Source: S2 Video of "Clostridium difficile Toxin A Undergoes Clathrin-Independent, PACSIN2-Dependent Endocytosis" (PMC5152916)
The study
The authors ask which endocytic route TcdA uses to get into cultured cells. They deplete or inhibit individual host endocytic factors, follow fluorescently labelled toxin, and measure the toxin's effects on cells.

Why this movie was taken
It tests the part played by caveolin-1, a main structural protein of caveolae. The cells are caveolin-1 knockout (Cav1-/-) mouse embryonic fibroblasts; a companion movie shows wild-type fibroblasts treated the same way. Cells were chilled at 10°C for 45 min, allowed to bind 10 nM TcdA for 45 min, then moved to an imaging plate reader at 37°C with 5% CO2. Single panel, bright field, greyscale, 20x/0.45 NA objective; there is no fluorescent marker. One image every 15 min for 5 h. The caption states 21 frames but the file holds 23, so the exact time of each frame is slightly unsure. No clock or scale bar is visible in the frames supplied.

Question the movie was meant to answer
What happens, if anything, to the shape of cells lacking caveolin-1 after exposure to TcdA, and when?

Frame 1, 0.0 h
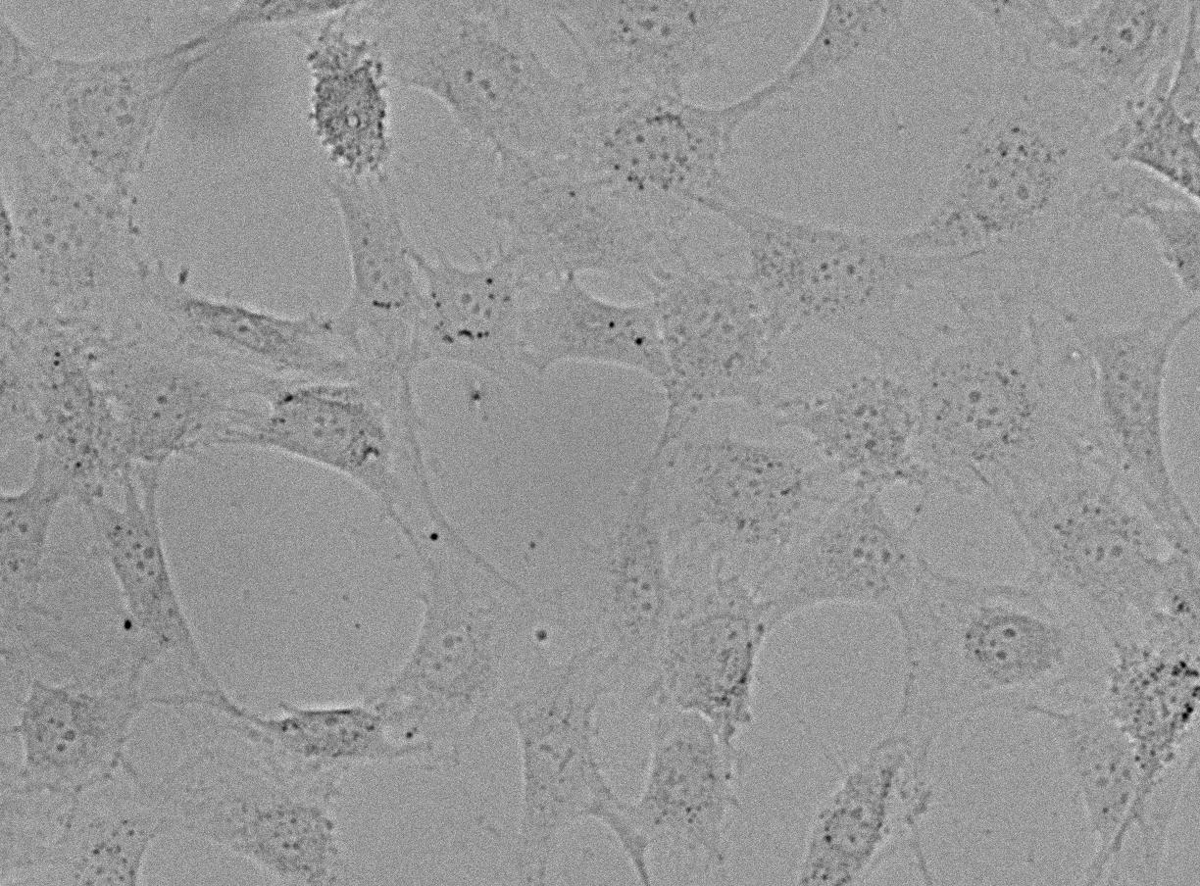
These mouse fibroblasts hold themselves flat by pulling on the substrate: Rho-family GTPases maintain the actin filaments, myosin tension and adhesions that keep a cell spread. That machinery is TcdA's target. From other work, the toxin binds the cell surface, is endocytosed, and crosses from acidified endosomes into the cytosol. There its freed glucosyltransferase domain inactivates Rho, Rac and Cdc42, so actin collapses and the cell retracts and rounds. Rounding therefore reports, with a delay, that active toxin reached the cytosol. These cells lack caveolin-1 and so should lack normal caveolae; if TcdA depends on that route, they should round late or not at all. The chill was meant to let toxin bind while slowing uptake, and warming should release it, though bound toxin is invisible here.

At the start the cytoskeleton looks intact. Most cells are thinly spread, with faint margins, long processes touching neighbours, and flat nuclei containing several dark bodies, probably nucleoli or mouse chromocentres. Smooth concave edges around cell-free gaps suggest contractile actin cables strung between adhesions. Granules, probably vesicles or lipid droplets, cluster around many nuclei. A few cells are already compact and granular, probably stressed or less well attached; they are a baseline to discount, not evidence of intoxication.

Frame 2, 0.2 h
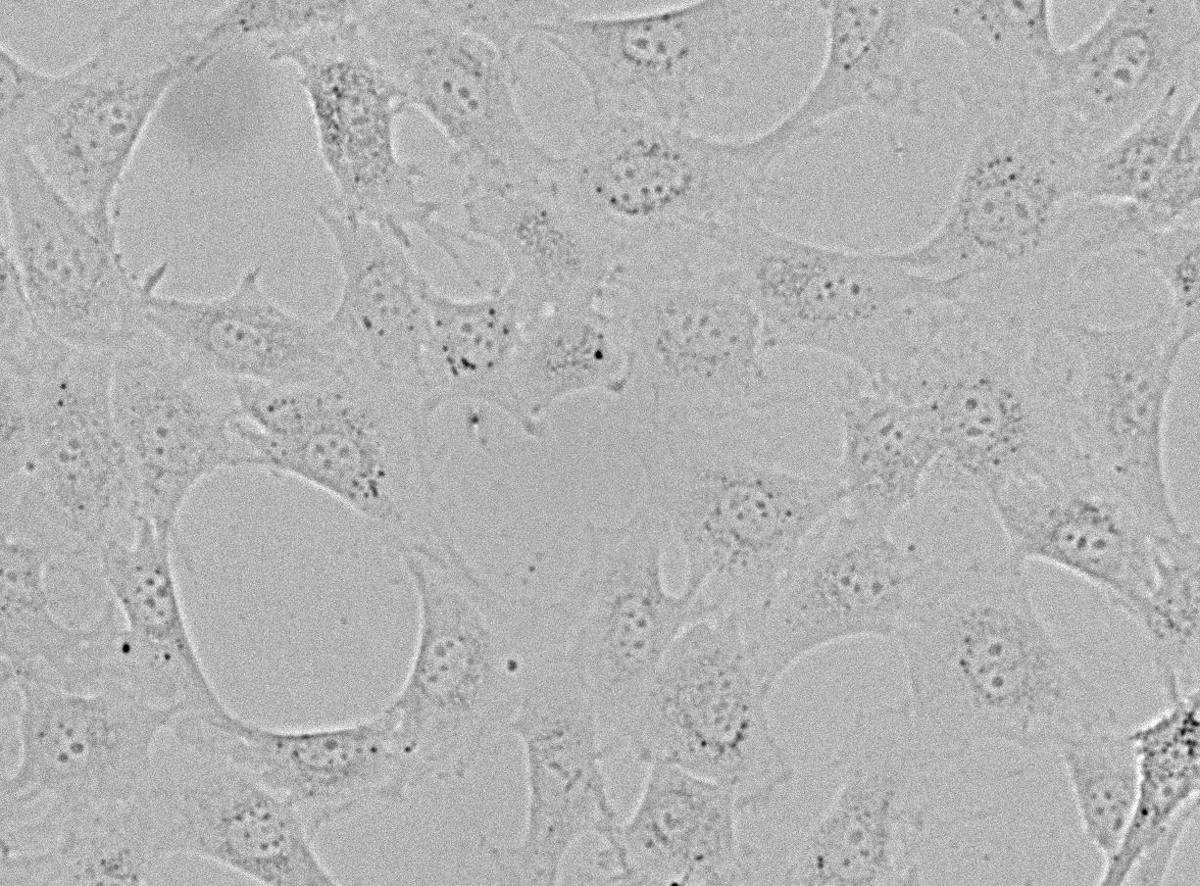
The fibroblasts stay spread and mechanically active in the first quarter hour of warming, so the Rho-family machinery still works in most of them. Around the large gap, neighbouring cells keep a taut edge that has become a smoother, more continuous arc, as expected if actomyosin cables are pulling between adhesions; a focus shift also sharpens edges and nuclei, so not all the added contrast is biological. Cells near the centre have moved and reshaped their margins, and the long process beside the central gap is no longer distinct. This probably reflects actin dynamics and motility recovering from the chill.

The compact granular cell near the upper gap has flattened and put out branched processes, so its earlier compact state was reversible, perhaps cold-related. One granular cell at the lower right instead looks narrower and thicker, but it was already abnormal. With no general rounding, there is no sign yet of enough toxin in the cytosol to collapse actin; at this early time, that does not distinguish a caveolin-1 requirement from the normal delay.

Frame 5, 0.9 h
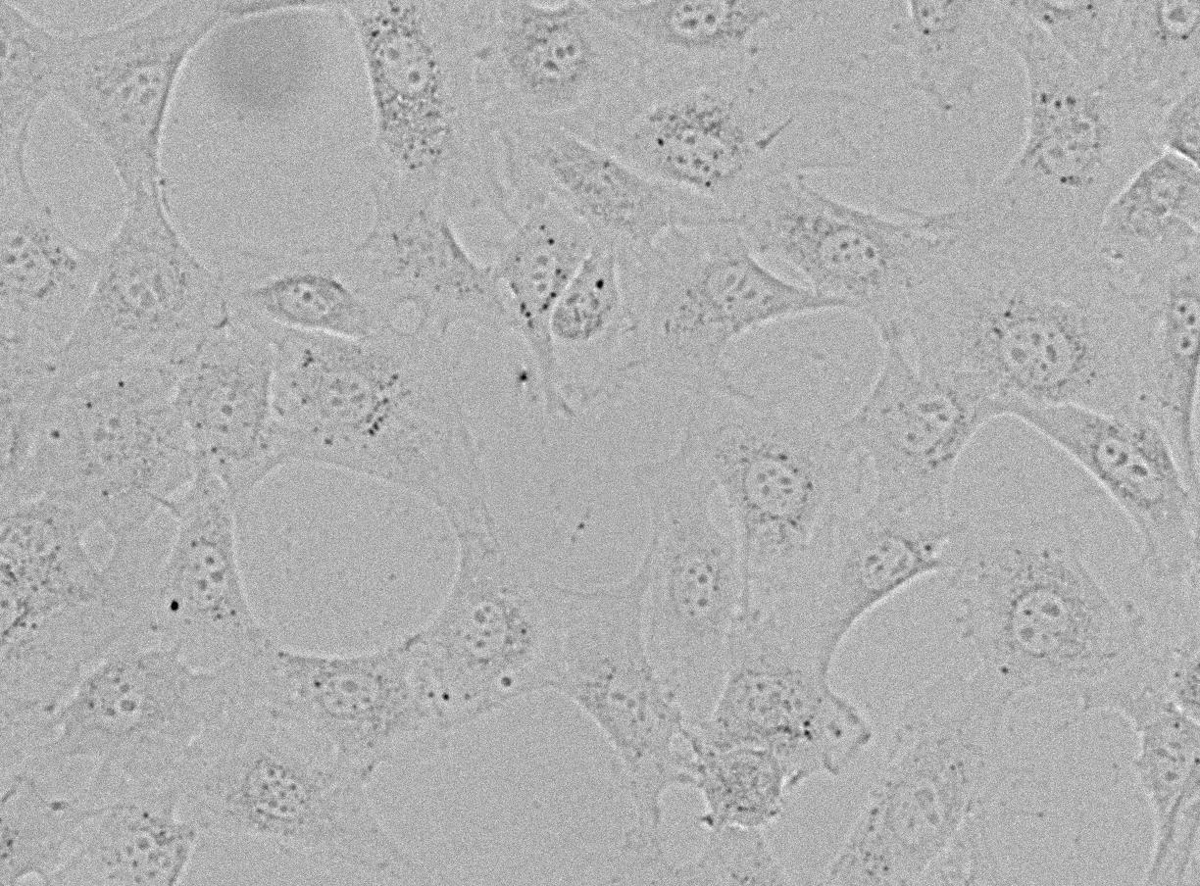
Most of these caveolin-1-null fibroblasts remain spread, adherent and motile nearly an hour into warming, so Rho-family signalling still works across the sheet. The cells bordering the large lower-left gap have extended into it from several sides, shrinking it while its edge becomes fainter and thinner. That net spreading probably needs Rac- and Cdc42-driven actin assembly, and is the opposite of intoxication.

Shape changes in individual cells are mixed. The cell carrying one dense granule drew up at 0.5 h, then flattened against its neighbour, and a granular cell near the lower centre compacted by 0.7 h, then partly respread. Such reversals suggest transient contractility or stress rather than lasting GTPase inactivation. The cell below the upper-left gap has narrowed into a thicker-edged spindle, and several margins on the right are more sharply concave; these could be early retraction or ordinary motility. Widespread rounding is still absent, which does not yet show that caveolin-1 is required.

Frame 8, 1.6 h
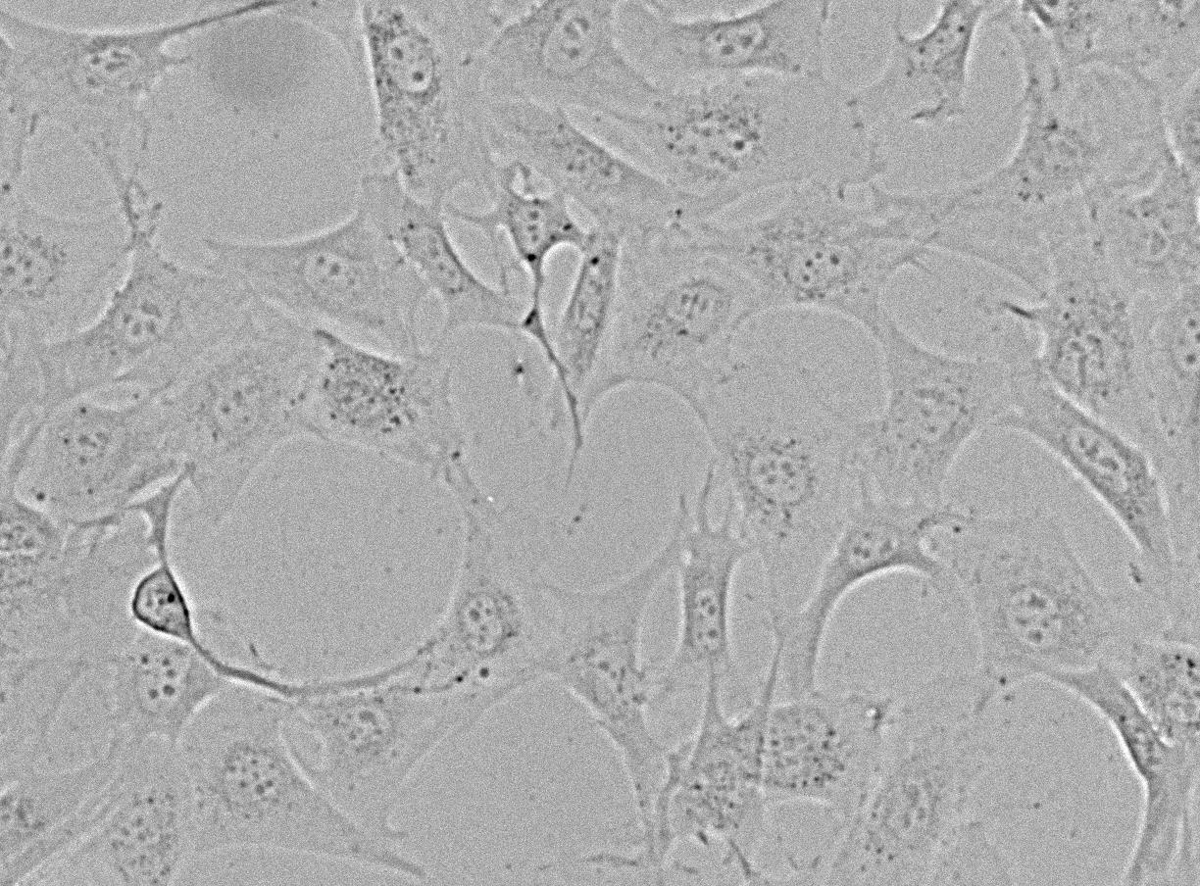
Some caveolin-1-null fibroblasts now begin a collapse that looks like early Rho-GTPase loss. A flat cell on the left rim of the round gap, marked by a dense granule and not the cell that drew up at 0.5 h, stays flat until 1.1 h, pulls into a thick body with thin tails by 1.4 h, and is more compact at 1.6 h. As it goes, the earlier net spreading reverses: the gap, which had lost about a third of its area by 0.9 h, is back to its starting size by 1.4 h and slightly larger at 1.6 h. The granular cell below the upper centre shrinks progressively into a branched body trailing a long process. By 1.6 h, a flat cell right of centre has also become a branched spindle, and one at the upper right has drawn in its margin. Thin tails would remain where adhesions outlast the cell's actin support, so toxin has probably reached the cytosol of these cells without caveolin-1.

Most neighbours remain spread, perhaps because toxin dose or uptake differs between cells; stress or motility could still explain individual retractions. The spindle below the upper-left gap has flattened again, so its earlier narrowing was reversible, not intoxication.

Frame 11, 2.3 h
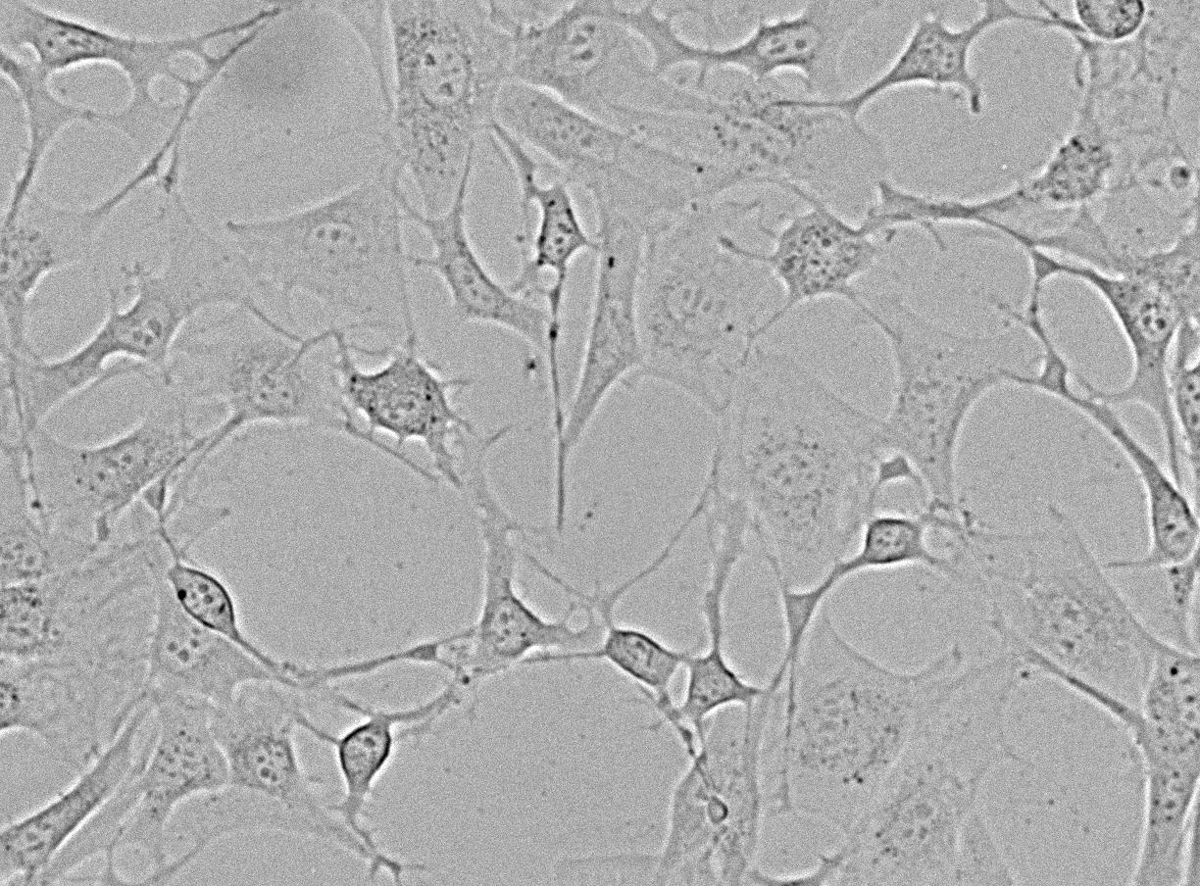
The collapse is now spreading through the caveolin-1-null population, which makes enough active toxin in the cytosol to disable Rho-family GTPases the best explanation. The cell between the two large lower gaps branches by 1.8 h and is a compact body on thin arms by 2.0 h. A flat neighbour along the lower gap follows, and a broad cell at the right pulls back from the spindle beside it, so that an oval opening widens between them, rimmed by narrow strands. The granular cells near the centre have shrunk inward by 2.3 h, leaving spiky tethers. Arms probably persist where adhesions and microtubules outlast the actin that filled the sheet between them; a row of beads beside one retracting cell shows a tether that is beading, though whether it is also breaking is unclear.

Unlike the early reversals, the cell on the left rim of the round gap has stayed compact, as lasting GTPase inactivation predicts. A cell at the upper right edge blebs at 2.0 h and is round by 2.3 h, though division or death could also explain it. Several cells remain flat, so intoxication is asynchronous. Caveolin-1 thus seems dispensable for entry, but any delay can be judged only against wild-type cells.

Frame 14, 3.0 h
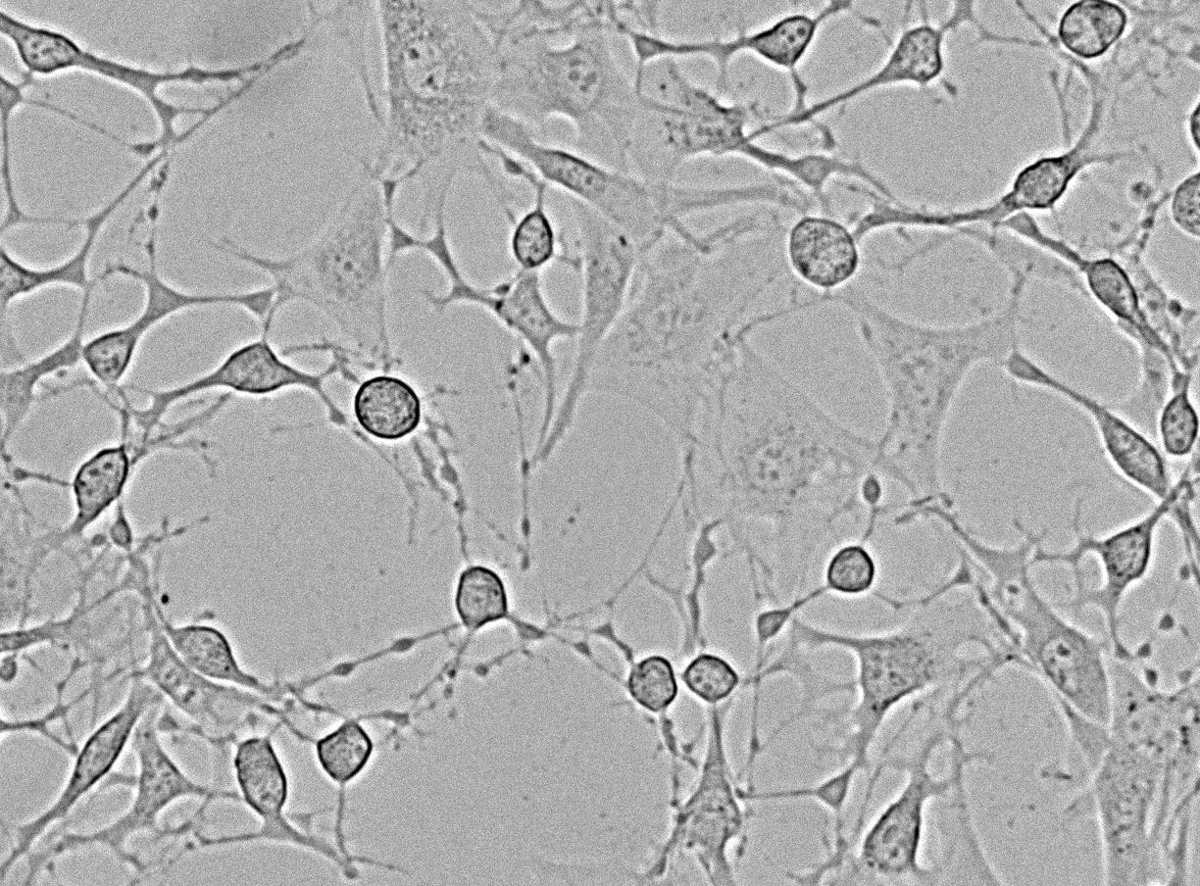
Rho-GTPase loss is now evident across much of the caveolin-1-null population: most fibroblasts have drawn into branched or spindle-shaped bodies, and a smaller group, perhaps a third, goes on to round up. The granular cell on the upper rim of the round gap has lost most of its spikes by 2.5 h and is nearly spherical by 2.7 h. The granular cell right of centre follows by 3.0 h, and the cells between the lower gaps shrink to small bodies on threads. Their thick, sharp outlines fit cell volume drawing up as adhesions and stress fibres fail.

The arms thin into strings of beads, many still continuous, so beading does not by itself mean that a tether is breaking. Membrane tension probably pearls a tube whose actin support has gone. The upper-right round cell has not divided, making mitosis less likely there.

Several cells near the upper centre and centre remain flat, so intoxication is still uneven. The spreading, sustained collapse strengthens the case for caveolin-1-independent entry, although an untreated control would be needed to exclude stress.

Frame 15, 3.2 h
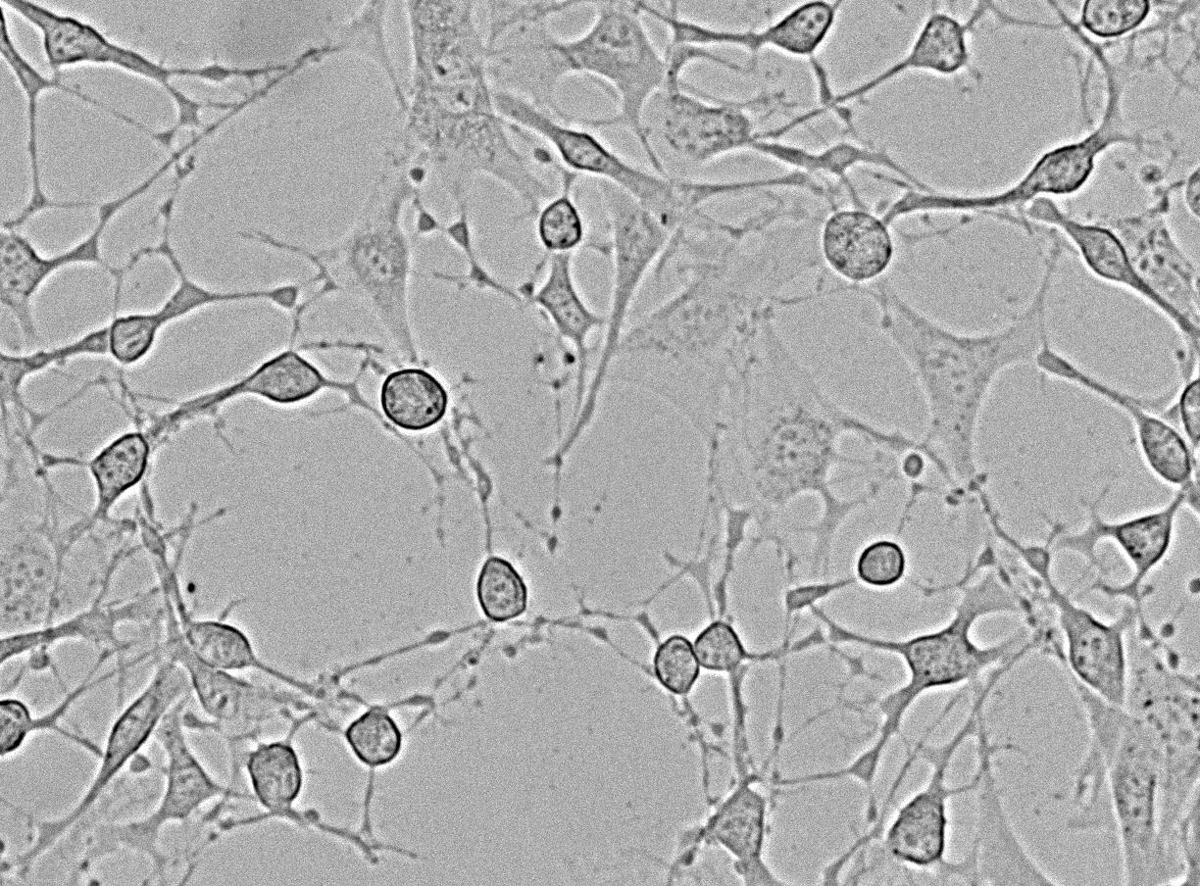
The late-responding caveolin-1-null fibroblasts now begin the same collapse, so their flatness looks more like delay than resistance, probably because toxin dose, uptake or cytosolic delivery differs between cells. The flat cell left of the upper centre has drawn its broad sheet into a narrow, tapering body. The large flat cell right of centre has opened rounded gaps along its lower margin, leaving arms between them. The broad cell below it has become a thick, branched body with deeply concave sides, as expected if actin support fails between the remaining adhesions.

Earlier responders do not respread: the spherical cells stay round, and a branched cell near the upper centre has lost much of a side arm, leaving thin, beaded remnants. Most affected cells are still branched or spindle-shaped rather than round. A few cells, including one at the upper centre, remain flat. Rounded cells keep sharp outlines, with no obvious lysis, which favours cytoskeletal failure over immediate death.

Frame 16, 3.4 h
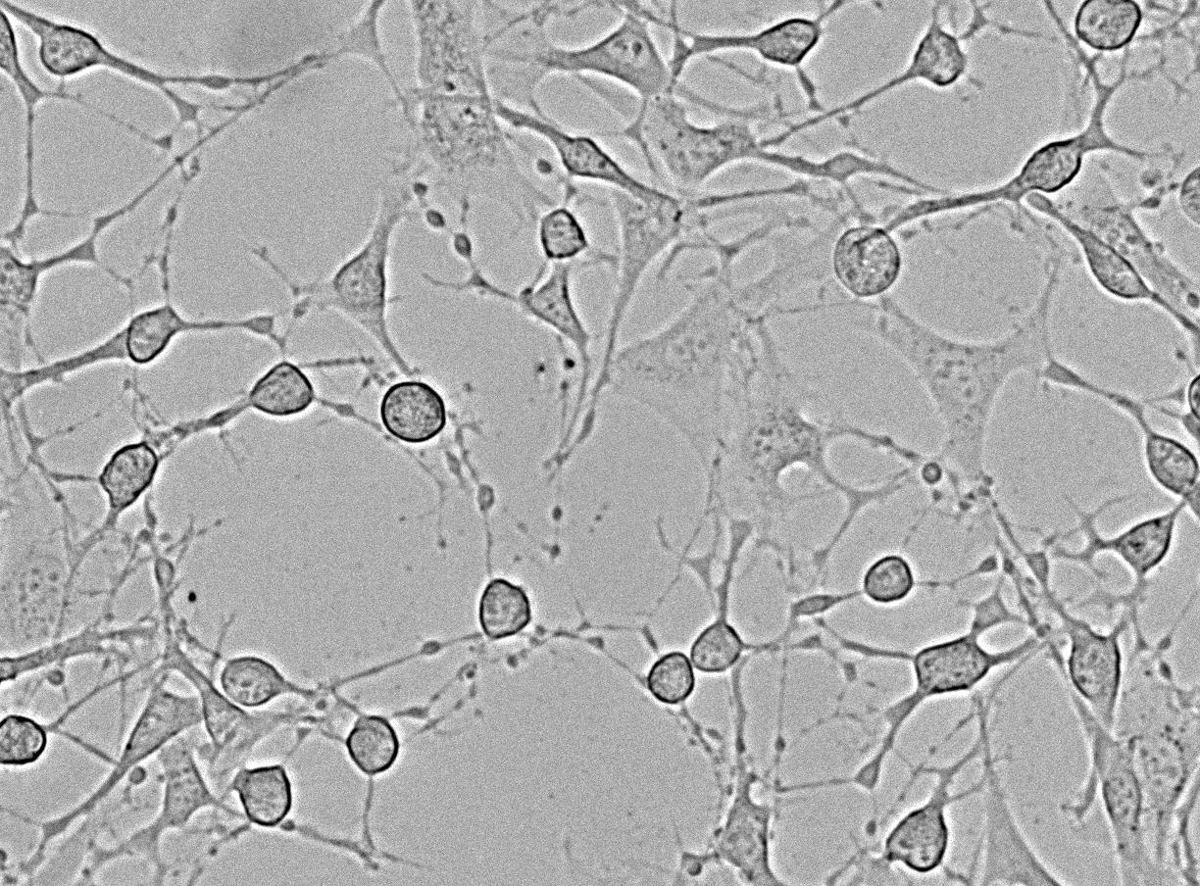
Rho-GTPase loss is still working through the caveolin-1-null population, with different cells at different stages of one collapse. Among late responders, the large flat cell right of centre is losing its sheet: a rounded opening now reaches almost to its nucleus, leaving curved arms where adhesions probably still hold. The tapering cell left of the upper centre and two cells near the top have drawn in further.

Cells already retracted move towards rounding. Along the upper-left rim of the round gap, one angular body shortens into a teardrop as its arms thin and bead. On the lower rim, another becomes egg-shaped as its broad link to its neighbours dwindles to a thread, probably as material returns to the cell body.

One spindle below that gap instead flattens into a triangle, so its narrowing was at least partly reversible and not all retraction marks intoxication. Broad cells at the upper centre and right remain flat, while the spherical cells stay intact.

